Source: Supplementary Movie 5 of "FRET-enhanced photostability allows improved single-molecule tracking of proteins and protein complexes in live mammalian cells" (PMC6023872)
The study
The authors pair a photo-modulatable donor fluorophore with the organic dye JF646, to which it can pass energy (FRET) when the two are within nanometres, and test how this affects imaging of single proteins and protein complexes in mammalian cells.

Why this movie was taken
Mouse embryonic stem cells express the centromeric histone CENP-A in two tagged forms, one fused to mEos3.2 and one fused to HaloTag (transfected in about five-fold excess) and labelled with JF646. Untagged CENP-A is also present. Weak 405 nm light photo-converts a few mEos3.2 molecules at a time; per the methods, 561 nm light excites them and a filter near 587 nm collects donor emission. White spots on black are candidate single mEos3.2-CENP-A molecules; the JF646 channel is not described as shown. Single panel, oblique-angle illumination, 500 ms per original frame, played at 10 frames per second. About half the file's frames appear to be repeats. Trolox was in the medium. No clock or scale bar. Movie 4 is the counterpart without JF646-CENP-A.

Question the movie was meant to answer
When JF646-labelled CENP-A is present, how bright are individual mEos3.2-CENP-A spots, how long does each stay visible, and does it move?

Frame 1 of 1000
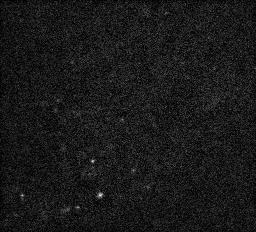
CENP-A replaces histone H3 in centromeric nucleosomes, marking where each chromosome builds its kinetochore. A nucleosome holds two copies, and centromeres cluster many such nucleosomes, so in these stem cells an mEos3.2-CENP-A can sit within nanometres of a HaloTag-JF646 copy, or of untagged CENP-A that offers no acceptor. Photo-converted mEos3.2 normally emits until it blinks or bleaches. A close JF646 would drain its excited state, dimming the donor but also leaving it less time for the chemistry that bleaches it. The experiment probes how that trade-off plays out for single molecules, and whether the chromatin carrying them moves.

At this moment only a few mEos3.2 molecules are emitting: about four clear spots and several barely above background, mostly in the lower half of the field, with no nuclear outlines to assign them to cells. The compact spots probably report chromatin-bound CENP-A, because freely diffusing protein would smear over a 500 ms exposure. Their brightness differs severalfold. The brightest could be a donor without a nearby acceptor, one better in focus, or two donors together; the faint ones could be quenched, out of focus, or autofluorescence. With JF646 unseen, this frame cannot separate these, nor reveal lifetime or motion.

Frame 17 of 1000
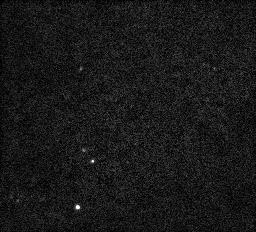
Over what is probably about 4 s, given the repeated frames, the emitting mEos3.2-CENP-A population largely turns over, while two sites recur where they were. The site near the bottom edge is faint at first, brightens, is dark for about 1.5 s, then returns severalfold brighter. Another, above it, goes dark for some 3 s and reappears without measurable displacement. This suggests little movement of the underlying chromatin, as expected for CENP-A held in nucleosomes. Each return could be one mEos3.2 leaving a dark state, or a neighbouring CENP-A copy being photo-converted at the same centromere. The brightening could reflect a lost or dark JF646 acceptor, a second donor, or a focus change.

The initially brightest molecule goes dark, and about 1 s after the start a brighter spot lights for one exposure more than one and a half spot widths away. With other sites this still, that is more likely a second molecule than a chromatin movement. An intense spot in the upper field lasts a single exposure, so bright emission can be brief, but bleaching and blinking remain indistinguishable.

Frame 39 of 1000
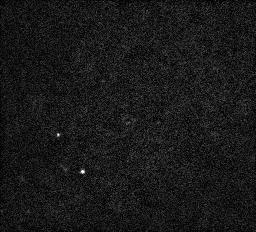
Bright emission keeps starting and stopping at sites that stay put, so chromatin seems to hold CENP-A more steadily than these mEos3.2 donors keep glowing. Over about 5-6 s, the site near the bottom edge goes dark, returns almost as bright, goes dark again, reappears much dimmer and is dark now, with no clear displacement. Blinking of one mEos3.2 fits the repeated returns; several CENP-A copies photo-converted in turn at one centromere fit the varying brightness. A JF646 entering or leaving its own dark state could also change donor output, but its signal is not shown. Dark gaps therefore need not mean bleaching, and one bright episode may understate a molecule's lifetime.

A faint compact site at upper right behaves differently: it stays lit in almost every exposure for the first 4 s, in place and sharp, so defocus does not explain its dimness. Dim, sustained emission is what transfer to a close JF646 could produce, though fast blinking fits too. At left, a diffuse spot is followed by a compact one in almost the same position, probably reflecting focus or a second donor. The brightest spot now appears only at this moment, consistent with a newly converted donor.

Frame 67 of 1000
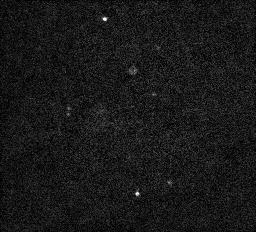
Individual mEos3.2-CENP-A molecules now differ in how long they emit as well as in brightness, and several bright sites relight where they were. Over roughly 7 s, the brightest spot of the last moment, at lower left, goes dark within one exposure, yet its position lights almost as strongly about 3 s and 5 s later. A second intense site nearby is lit for 1 s while the first glows weakly, so at least two CENP-A copies alternate here and neither is travelling. Both molecules brightest now have also flashed earlier in this interval, each in place. Blinking or conversion of another copy at the same centromere fits.

Dimmer emission can last longer. The faint, sharp site at upper right is lit in most exposures for 5-6 s before disappearing, and stays put. A broad emitter in the upper middle appears abruptly and very bright, loses about three-quarters of its output within 1 s, then holds a dim, ring-shaped signal in place for 2 s. Several donors switching off could do this; so could a JF646 acceptor starting to absorb. The ring shape suggests that this emitter is out of focus, so its width and absolute brightness say little about transfer.

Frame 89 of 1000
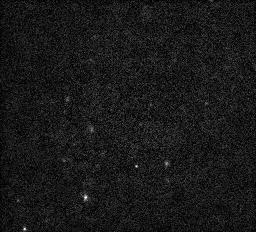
One compact CENP-A site now emits, in place, at two quite different levels, so donor brightness is not a fixed property of a site. Over roughly 5-6 s, the field nearly goes dark midway, then an intense mEos3.2 spot appears below the centre. Within about 1 s its output falls to less than half, and it then stays dim for the last 1.5 s, without measurable displacement. It stays sharp, so defocus is an unlikely cause. A nearby JF646 leaving a dark state and resuming energy transfer could do this; so could one of two donors bleaching, or blinking within the 500 ms exposures.

Other sites also look anchored in chromatin. The ring-shaped emitter keeps its dim level for about 2 s more and then switches off between two exposures, as a single remaining donor would, while a site near the bottom edge also holds position over the last 1-2 s. Both earlier bright molecules vanish within about 1 s, so the longest emission here is again dim, though these few examples include no comparison without JF646.

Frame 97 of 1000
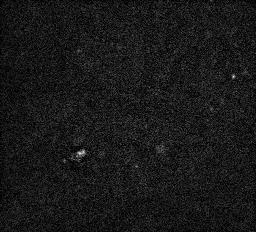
Over about 2 s, one mEos3.2-CENP-A site keeps emitting in place at a low, unsteady level while the brighter emitters come and go around it. The compact site below the centre dips, recovers and is now at its weakest, barely above background, with no measurable displacement, consistent with CENP-A held in chromatin. Its output wavers rather than declining steadily, which fits blinking within exposures or changing transfer to JF646 better than several donors bleaching one after another. A faint site at lower left also persists in place, adding to the examples of dim emission lasting longer.

The two brightest molecules near the bottom are gone by the next exposures; one leaves a diffuse patch there that then disappears, perhaps a defocused or second donor. A new emitter at lower left is irregular and elongated, unlike a single anchored molecule. It could be CENP-A moving during the exposure, several overlapping donors or autofluorescent material; one exposure cannot tell.

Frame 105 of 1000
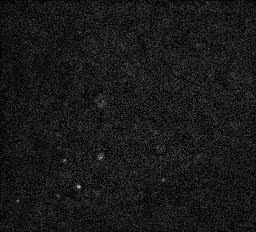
Dim mEos3.2-CENP-A sites outlast the bright emitters again, and now a few also gain output in place over about 2 s. The faint lower-left site stays visible without measurable displacement and ends brighter. A second faint site, to its right, brightens by the next sample and persists, its outline changing but its centre barely moving. Both fit CENP-A held in chromatin. The rises could come from less blinking within each exposure, another donor converting nearby, a JF646 acceptor going dark, or a focus change.

The irregular emitter collapses within about 1 s to a diffuse patch, then disappears. That makes stationary autofluorescent material less likely, but overlapping donors switching off and a mobile source both remain possible. The bright molecule at upper right also vanishes, and the compact site below the centre is now dark, through bleaching or blinking. Several other emitters, the brightest at lower left, appear at separate positions, more like newly converted copies than centromeres that have travelled.

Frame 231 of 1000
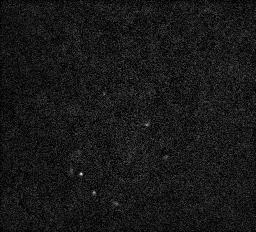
Photo-conversion keeps supplying fresh mEos3.2-CENP-A donors over about half a minute, and most go dark within about a second, so the visible molecules are replaced many times. Intense donors light throughout the interval, at scattered positions, usually for a single exposure or two. They look like newly converted or returning copies rather than one travelling centromere.

A minority emit for several seconds without moving, as expected for CENP-A anchored in chromatin. A compact site near the left edge is lit in every exposure of the first 5 s, at varying strength. Later, a site near the bottom is lit for about 5.5 s: it starts weak, brightens threefold, then settles at roughly half its peak. Others in the middle and along the upper edge also last about 5 s. Less blinking, another donor, or changing transfer to JF646 could each alter output this way.

A diffuse emitter in the upper middle recurs several times over some 25 s at nearly the same position. A returning donor or another CENP-A copy could explain it, but its blurred shape suggests defocus, so its dimness is weak evidence for transfer to JF646.

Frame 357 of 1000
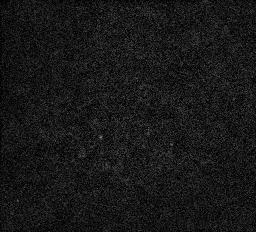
Dim mEos3.2-CENP-A sites persist and recur in place while bright donors come and go, over roughly 30 s. At upper right, a compact donor starts moderately bright, falls to about half within 2 s, holds that level for some 5 s without measurable displacement, then switches off between two exposures. A long, dim, steady level ending in one step is what a single donor next to an absorbing JF646 could give; one of two donors bleaching first fits too. Near the lower-left edge, a fainter site flickers in place for about 25 s, lit in nearly every exposure for one stretch of about 7 s. This is good evidence for stably held chromatin. Its neighbour's position, where a weak spot remains now, is probably a different CENP-A copy.

A site near the bottom recurs for some 13 s. Bright donors also return: one in the upper middle lights strongly several times, seconds to tens of seconds apart, and a dim lower-left site flares twice after about 4 s of weak emission. The field is now nearly dark, but three bright donors were lit 1 s ago, so this is a momentary coincidence of dark states rather than donor depletion.

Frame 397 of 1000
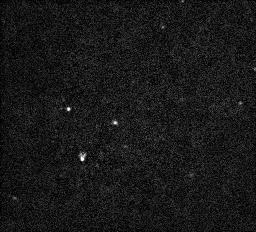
Photo-conversion and blinking refill the emitting mEos3.2-CENP-A population within about 1-2 s of the dark moment, so that was a single sparse exposure rather than donor depletion. Over about 10 s, the clearest return is near the bottom: a bright, compact donor goes dark, then reappears dimmer without measurable displacement. Blinking could explain this, as could conversion of another copy at a chromatin-held site, or renewed transfer to JF646.

A diffuse lower-left site, barely visible at the start, flares into an irregular patch, goes undetected, then lights again in almost the same place with a compact spot on its lower side. This suggests several donors, perhaps at clustered centromeres, though defocused emission or autofluorescent material remains possible.

Left of centre, a site brightens in place, disappears, and returns offset by less than half a spot width, through slight chromatin movement or a neighbouring copy. An emitter lit now lies about one and a half spot widths beyond it, far enough that a separate copy is more likely. A faint lower-right site flickers in place for most of the interval, so its recurrence alone is not evidence of one long-lived donor.

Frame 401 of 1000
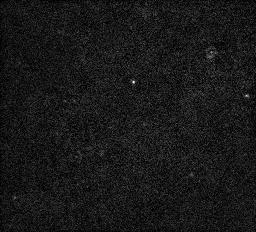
Over about 1 s, the three brightest mEos3.2-CENP-A emitters switch off or fade while weaker ones persist. The donors at left and in the irregular patch drop to near background by the next sample; the central one remains dimly lit in place, then is lost. A new bright donor in the upper field lasts one sample. Faint sites at lower left and lower right stay lit throughout without measurable displacement, so the lower-right site can sustain emission as well as flicker. Chromatin anchoring explains their stillness; transfer to JF646 could explain their longevity, but so could blinking or defocus.

A barely detectable site above the centre brightens in place and stays compact, perhaps through less blinking, a second donor, or a JF646 acceptor going dark.

Both parts of the irregular patch collapse together, which weakens my suggestion of several independent donors; one distorted or moving source also fits. A new ring-shaped emitter at upper right is probably out of focus.

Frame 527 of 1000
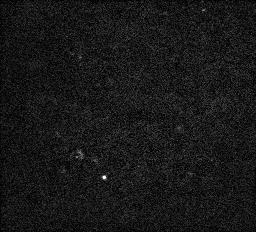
Chromatin appears to hold CENP-A sites in place for about 30 s while the mEos3.2 donors light up intermittently. The lower-right site is faintly lit in most exposures for the first 17 s or so, with gaps of up to a few seconds, then only sporadically, and marginally again at the end, with no measurable displacement. This is good evidence for anchored chromatin. Emission that is dim yet nearly continuous for seconds at a time could come from one donor close to JF646, but blinking and conversion of other copies also fit. The faint lower-left site also returns in place for several seconds.

In the lower left, a moderate emitter relights repeatedly over some 20 s, at one moment about twice as bright as at first, almost exactly where it was. A JF646 acceptor lost or in a dark state could explain the gain, as could a second donor. Farther up at left, another site flashes at least ten times within 17 s, more like blinking or several copies than one uninterrupted emitter. The brightest molecule now lies several spot widths from the lower-left site and is probably a separate copy.

An irregular patch relights where only a trace remained at the start. If it is the earlier patch, a mobile source becomes less likely, favouring a fixed, probably defocused or multi-donor site.

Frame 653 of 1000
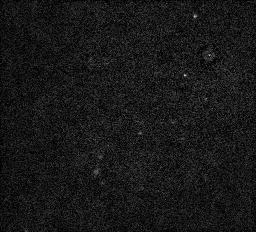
Photo-conversion keeps replacing the emitting mEos3.2-CENP-A population over about 30 s, while several sites, bright ones included, emit in place for seconds. Early on, five compact donors light together left of centre, perhaps centromeres of one nucleus. Three of them persist at a moderately high, steady level for about 1.5 to 4 s, with no measurable displacement, and the longest-lasting ends abruptly, as one donor bleaching or entering a dark state would. Long emission is therefore not confined to dim sites.

Two sites, at left and right of centre, then emit. The left one holds a steady level for about 2.5 s and returns as bright 3 s later. The right one lasts about 6.5 s without going dark: it flares, falls about fivefold within one exposure, fluctuates, recovers to about two-thirds of the flare and switches off at once. It is broad and irregular, which favours several donors blinking at one centromere over one donor losing and regaining JF646 quenching. A site can thus change brightness class repeatedly, blurring any link between dimness and longevity.

Near the lower-left edge, an emitter reappears less than a spot width away after 5 s: slight movement or a neighbouring copy. Emission then thins for some 10 s but never stops for more than an exposure or so, and fresh donors appear, mainly at upper right, including a ring-shaped, probably defocused one.

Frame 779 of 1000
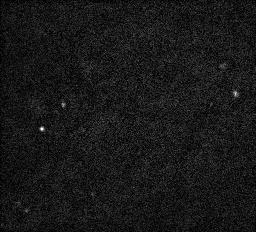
Chromatin-held CENP-A sites stay in place here for up to about 25 s, while the mEos3.2 donors reporting them switch on and off. The clearest is a site in the lower left, which relights about ten times over the whole interval, at levels from faint to intense, with positions scattered by up to about half a spot width. Repeated blinking fits, but several CENP-A copies at one centromere, or at close neighbours, would also explain the spread. A site near the top edge is lit, goes dark and is lit again in place several times within about 13 s.

A diffuse emitter near the lower-left edge is weakly detectable for some 20 s, in most exposures, and is fading now. Transfer to JF646 could make a donor this dim and lasting, but its blur points to defocus or autofluorescent material.

Bright emission is not always brief: one intense donor in the lower field glows almost at full strength for about 2.5 s, stays put, and then switches off. The brightest emitter now lies less than a spot width from one lit about 20 s earlier: slight chromatin movement or a neighbouring copy.

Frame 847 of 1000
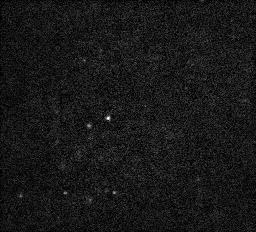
Two neighbouring CENP-A sites in the lower field take turns emitting over about 17 s, and are now lit together, so what could have passed for one molecule hopping back and forth is at least two copies. The left site is moderately bright, goes dark, returns brighter, and is now faint, with no measurable displacement over more than 10 s. This fits chromatin-held CENP-A. Blinking, repeated conversion or changing transfer to JF646 could vary its output. The right site returns almost a spot width away after about 7 s, through small movement or another copy.

The diffuse emitter near the lower-left edge had not finished fading: it brightens as a ring, weakens in place, then is lost, strengthening the case for defocus over transfer as the cause of its dimness. A weak site near the bottom recurs in place for about 7 s. The brightest molecule now has been lit at nearly full strength for the last five exposures, about 2.5 s, without moving, whereas most bright donors elsewhere go dark within a second or so. It shows that a bright donor, presumably not strongly quenched, can sometimes outlast its neighbours.

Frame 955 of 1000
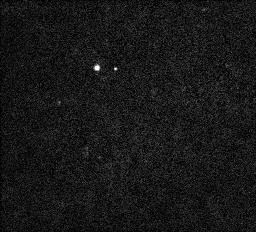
Chromatin-held CENP-A sites keep their positions over about 27 s while the mEos3.2 donors reporting them switch on and off. A compact site near the lower-left edge emits for about 14 s, jumping again and again between dark, weak and nearly full output within single exposures, and is last seen at close to full brightness before it stops abruptly. Without steady fading, rapid blinking of one donor or switching among a few copies fits best; changing transfer to JF646 could contribute to the weak states.

A site at right lights about a dozen times over some 22 s in the same position, several times equally brightly. Another, right of centre, returns brighter after about 14 s. The intense donor in the lower field goes dark, relights within 2 s and flashes several times more, and only a faint signal marks its position now. Blinking, conversion of a neighbouring copy or a newly active acceptor could each explain that dim return. Another lower-left site stays bright in most exposures for about 3 s, so some intense emission lasts.

Two emitters in the upper field are new now. The brighter also looks wider, which may mean several donors at one centromere, though display saturation could broaden it too.

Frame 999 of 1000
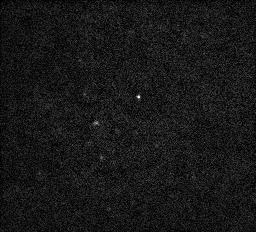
Photo-conversion is still supplying mEos3.2-CENP-A donors as the movie ends, and chromatin still holds some sites nearly still while emission turns over. Over about 11 s, the two bright upper emitters vanish within about 1 s, and six spots of mixed brightness lit together midway are undetected about 2 s later. One of the six had stayed lit in place for five exposures, weakening only in the last.

The best example of anchoring is a site in the lower field: it is faint at the start, flares twice to high brightness with flickering between, and is faint again at the end. Its emission comes from two fixed positions about half a spot width apart, first one, then the other, then the first and again the second. Two neighbouring CENP-A copies, perhaps at one centromere, explain that better than drifting chromatin; blinking or repeated conversion would supply the gaps.

Overall, the movie supports limited movement and mostly brief emission: bright or dim, most episodes last about a second or less, with a minority lasting several seconds. On its own it cannot credit JF646 for the long ones: the acceptor is unseen, several dim emitters look defocused, and lifetimes need comparing with Movie 4.

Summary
CENP-A is built into centromeric nucleosomes, where an mEos3.2 copy may lie within nanometres of HaloTag-JF646 or untagged CENP-A. Weak 405 nm light converts a few mEos3.2 donors at a time. Each emits until it blinks or bleaches, and a close JF646 should dim it while slowing its bleaching.

If about half the frames are repeats, the movie covers roughly 250 s. A few donors of mixed brightness emit at the start, and they are replaced throughout at a nearly steady rate. Nearly dark moments (frame 357, about 89 s) usually last an exposure or two, and donors still light up at about 250 s (frame 999), so conversion had not exhausted the supply. Most emission lasts a second or less, but some sites glow for 3-8 s and many relight in place. That stillness fits CENP-A anchored in chromatin. Several sites change brightness without moving, so brightness is not a fixed property of a site.

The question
Partly answered. Spot brightness varies severalfold at almost every moment (frames 1, 89, 999), and the brightest saturate the display. About 70% of bright emissions and 80% of dim ones last 1 s or less. Long ones can be dim (about 5 s by frame 97, 7 s before 357) or fairly bright (4 s before 653, 2.5 s at 847). Followed sites mostly return within a fraction of a spot width, and the field does not drift.

Compared in the same way, Movie 4, without JF646-CENP-A, has fewer long emissions: 0.3% of its dim emissions and 3% of its bright ones last 3 s or more, against 2% and 8% here. Bright emissions are also a larger share there (17% against 9%). The purified proteins shift the same way, from 5% in Movie 1 to 33% in Movie 2 for spots of middling display brightness. Dimmer but longer-lived donors are what transfer to JF646 predicts. With one movie per condition and unknown display scaling between them, this supports transfer without proving it, and no single dim site here can be credited to JF646.

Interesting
1. Emission returns in place after dark gaps (frames 67, 527, 955). Blinking must contribute: purified mEos3.2 in Movie 1 returns at the same spot after about a third of its emissions, typically within seconds, and other work finds mEos3.2 blinking over seconds (PMC7536177). Returns here often follow gaps of tens of seconds, which more probably involve several CENP-A copies at one centromere. I am confident of the recurrence, less so of the split. A second-colour centromere marker would test it.

2. Compact sites drop to a lower level and hold it before switching off (frames 89-97, and before 357). JF646 may switch between dark and absorbing states, but blinking or one of two donors bleaching fit too. Confidence in transfer at any one site is low. Recording JF646 simultaneously, then bleaching it, should show whether donor output rises.

3. Some sites alternate between two close positions (frame 999), and two neighbours take turns, then light together (847). These are at least two copies each, fairly surely, perhaps at one centromere or two clustered ones. Small centromere movement elsewhere is possible but uncertain. Continuous tracking against a centromere marker, with fixed cells as control, would separate motion from neighbouring copies.

